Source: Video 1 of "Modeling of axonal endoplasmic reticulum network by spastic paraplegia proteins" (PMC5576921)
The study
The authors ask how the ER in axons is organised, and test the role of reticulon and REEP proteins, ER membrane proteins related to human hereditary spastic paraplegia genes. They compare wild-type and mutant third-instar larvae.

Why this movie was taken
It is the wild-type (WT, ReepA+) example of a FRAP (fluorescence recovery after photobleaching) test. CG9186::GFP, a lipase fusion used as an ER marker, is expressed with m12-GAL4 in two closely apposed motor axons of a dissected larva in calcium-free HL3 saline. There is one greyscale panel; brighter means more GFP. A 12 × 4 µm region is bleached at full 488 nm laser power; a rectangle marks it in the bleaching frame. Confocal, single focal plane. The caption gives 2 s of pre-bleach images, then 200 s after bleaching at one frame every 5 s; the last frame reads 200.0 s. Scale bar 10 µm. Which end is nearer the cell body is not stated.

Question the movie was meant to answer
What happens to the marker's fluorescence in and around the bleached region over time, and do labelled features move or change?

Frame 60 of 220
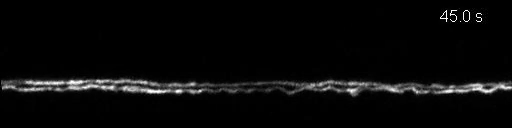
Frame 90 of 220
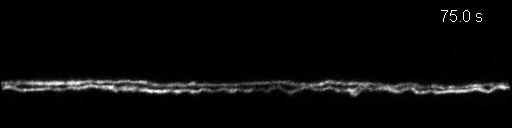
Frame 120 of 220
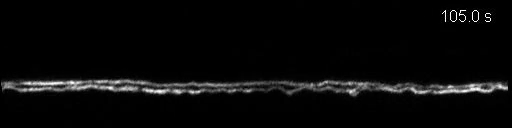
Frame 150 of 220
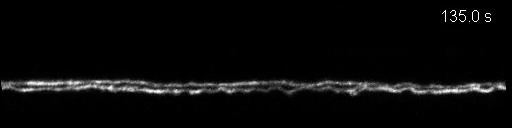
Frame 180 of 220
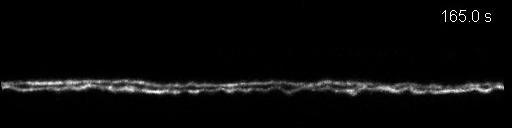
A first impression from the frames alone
A several-micrometre stretch of labelled ER advances late into the bleached segment, then stops with a bright tip. Frames: by 95-100 s the straighter axon is dim and nearly even along its segment. A brighter stretch then enters from one border, about 3 µm in at 105 s and about 7 µm in by 125 s. It ends in a sharp bright tip that stays near mid-segment through 135 s and softens by 140-155 s. The wavier axon beside it shows no comparable front. Knowledge: diffusive FRAP recovery should slow and smooth with time, so it should not produce a late, one-sided, sharp edge. A pace of a few tenths of a µm/s is compatible with motor-driven or microtubule-tip-driven ER movement known from other cells. Inference: an ER tubule or bundle slid or grew through the existing ER, so axonal ER may be renewed by episodic bulk advance as well as lateral diffusion. If so, an averaged recovery curve would mix two processes.

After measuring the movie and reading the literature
Axon ER stretch slides into a bleached zone
In one of two normal fly motor axons filmed, a bright stretch of endoplasmic reticulum appears to push several micrometres outward, away from the cell body, into a bleached zone and stop there, so part of that axon's "diffusion" recovery may have come from moving membrane.

This is one event, in one of two axons of the only wild-type movie. The tests that would settle it (z-stack, filler marker, second ER marker, motor or microtubule disruption) are not in the data.

The two motor axons recover differently. In the wavier axon, label returns slowly and in place. In the straighter axon it returns to about half of its bleached signal and stalls from 65 to 95 s. A bright stretch then enters from the left border, labelled proximal in Fig. 5A, so the movement is anterograde.

A kymograph for each axon shows the moving edge. It sits about 2 µm outside the bleached box until 70 s, reaches the border by 95 s, lies 3.0 µm inside at 105 s and 7.5 µm at 125 s, then mostly stays. The first reader's distances were right; onset was earlier, and the stretch outlasted its bright tip. Arrival time rises with position in this axon (rho 0.96), not in its neighbour (-0.13) or the unbleached flank (0.01). Mean speed is about 0.2 µm/s.

Uniform diffusion fitted to the first 90 s predicts about half of what is seen behind the front. Signal there exceeds pre-bleach by 15-20% while the distal part stays near half. I infer added membrane: a thin ER element that slid or grew through existing ER.

Evidence against: the neighbour brightens at the same place from 105-120 s; lateral width rises slightly at x=240-258 and more by 190-200 s; at 100-105 s the edge fits a ramp as well as a step; upstream texture does not slide and nearby losses look too small. Progressive tilt into the focal plane therefore remains a serious rival.

Such movement is a known kind. The authors describe brighter ER regions moving either way, and arrows mark an earlier excursion in this very axon. Video 4 has a measurable moving edge, Video 2 a visible one, both in mutants. Their review describes motor-driven ER sliding in axons, and another neuronal study says ER FRAP can mix diffusion and remodelling.

What the paper leaves out is this event. Its kymograph stops at 100 s, and a caption attributes recovery to diffusion, not ER movement. One of two other wild-type kymographs seems to contain a similar front. Recovery here rises from 0.50 to 0.76 between 95 and 110 s, so a single exponential would blend two processes in this axon. Effects on the seven-recording average are untested. The claim that ER is continuous is not threatened.

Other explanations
1. Progressive tilt of pre-existing ER into the single focal plane: about 0.2. For: one plane; the neighbour also gains at x=216-250 from 105-120 s; lateral width at x=240-258 rises from 1.52 px (80 s) to 1.66 (130 s), and to about 1.8 at 190-200 s there and at x=264-280, so some late defocus is likely. Against: no order in the neighbour; width at x=216-236 shows no step (1.52-1.68 px, 100-160 s); start in unbleached axon; mostly fixed end point. 
2. Sudden opening of a barrier or tubule fusion letting marker flood in: about 0.05. It could give a late one-sided rise, less easily a sharp stopped edge or signal above pre-bleach. 
3. Plain lateral diffusion: under 0.03. Against: 65-95 s plateau, late one-sided edge, overshoot, model failure. Caveat: 1D uniform model, best D at the top of the tested range (0.8 µm²/s). 
4. Drift, splice, repeated frames or display scaling: under 0.02. Flank features stay put and clock labels step every 5 s. 
5. Motile non-ER carrier bearing the marker (the protein family also marks lipid droplets): not excluded; a length of several µm argues against a droplet.

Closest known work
Nearest: PMC5576921 (source, opened). Same marker, axons and class of movement. Left as new: this late front inside the bleached segment of a wild-type axon and its share of that axon's recovery. 
PMC7025499 (opened; same laboratory, review): axonal ER shows anterograde and retrograde transport; describes kinesin/dynein ER sliding and tip-attachment growth, citing Farías 2019 (not opened). No such FRAP event in the passages read. 
PMC6792018 (opened at passages): Methods state that neuronal ER FRAP recovery can mix diffusion in existing tubules with local ER remodelling, so the mixing idea is already in print; luminal marker, cultured hippocampal neurons, no directed front in the passages read. 
PMC11338522 (opened at passages): no matching event found. 
PMC8302662 and PMC10072275 (search abstracts only): ER transport and organisation, no match visible.

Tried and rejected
Diffusion model: fails for the upper axon. Ordered front in the neighbour: none; fixed patches at x≈232 and 248 rise from 40-75 s. Block translation with matching upstream loss: not found. Focus signs: no width step at x=216-236, but a small rise at x=240-258 and late broadening. Mirror edge from the distal border: no comparable late front. Flank-corrected overshoot (1.4-2.0 times) is not relied on, because the flank itself fell to 0.59 by 200 s. Pattern correlation with pre-bleach falls from 0.64 to -0.29 in the upper axon, but is low in the neighbour too (0.21 to -0.23), so not decisive. Positive control, Video 4: the change-point method follows a proximally directed edge over about 20 µm at roughly 0.3 µm/s, with outliers (rho -0.67; regression gave 0.46). In Videos 2 and 3 it found no single order. Not run: formal detection threshold or false-positive rate over all axons.

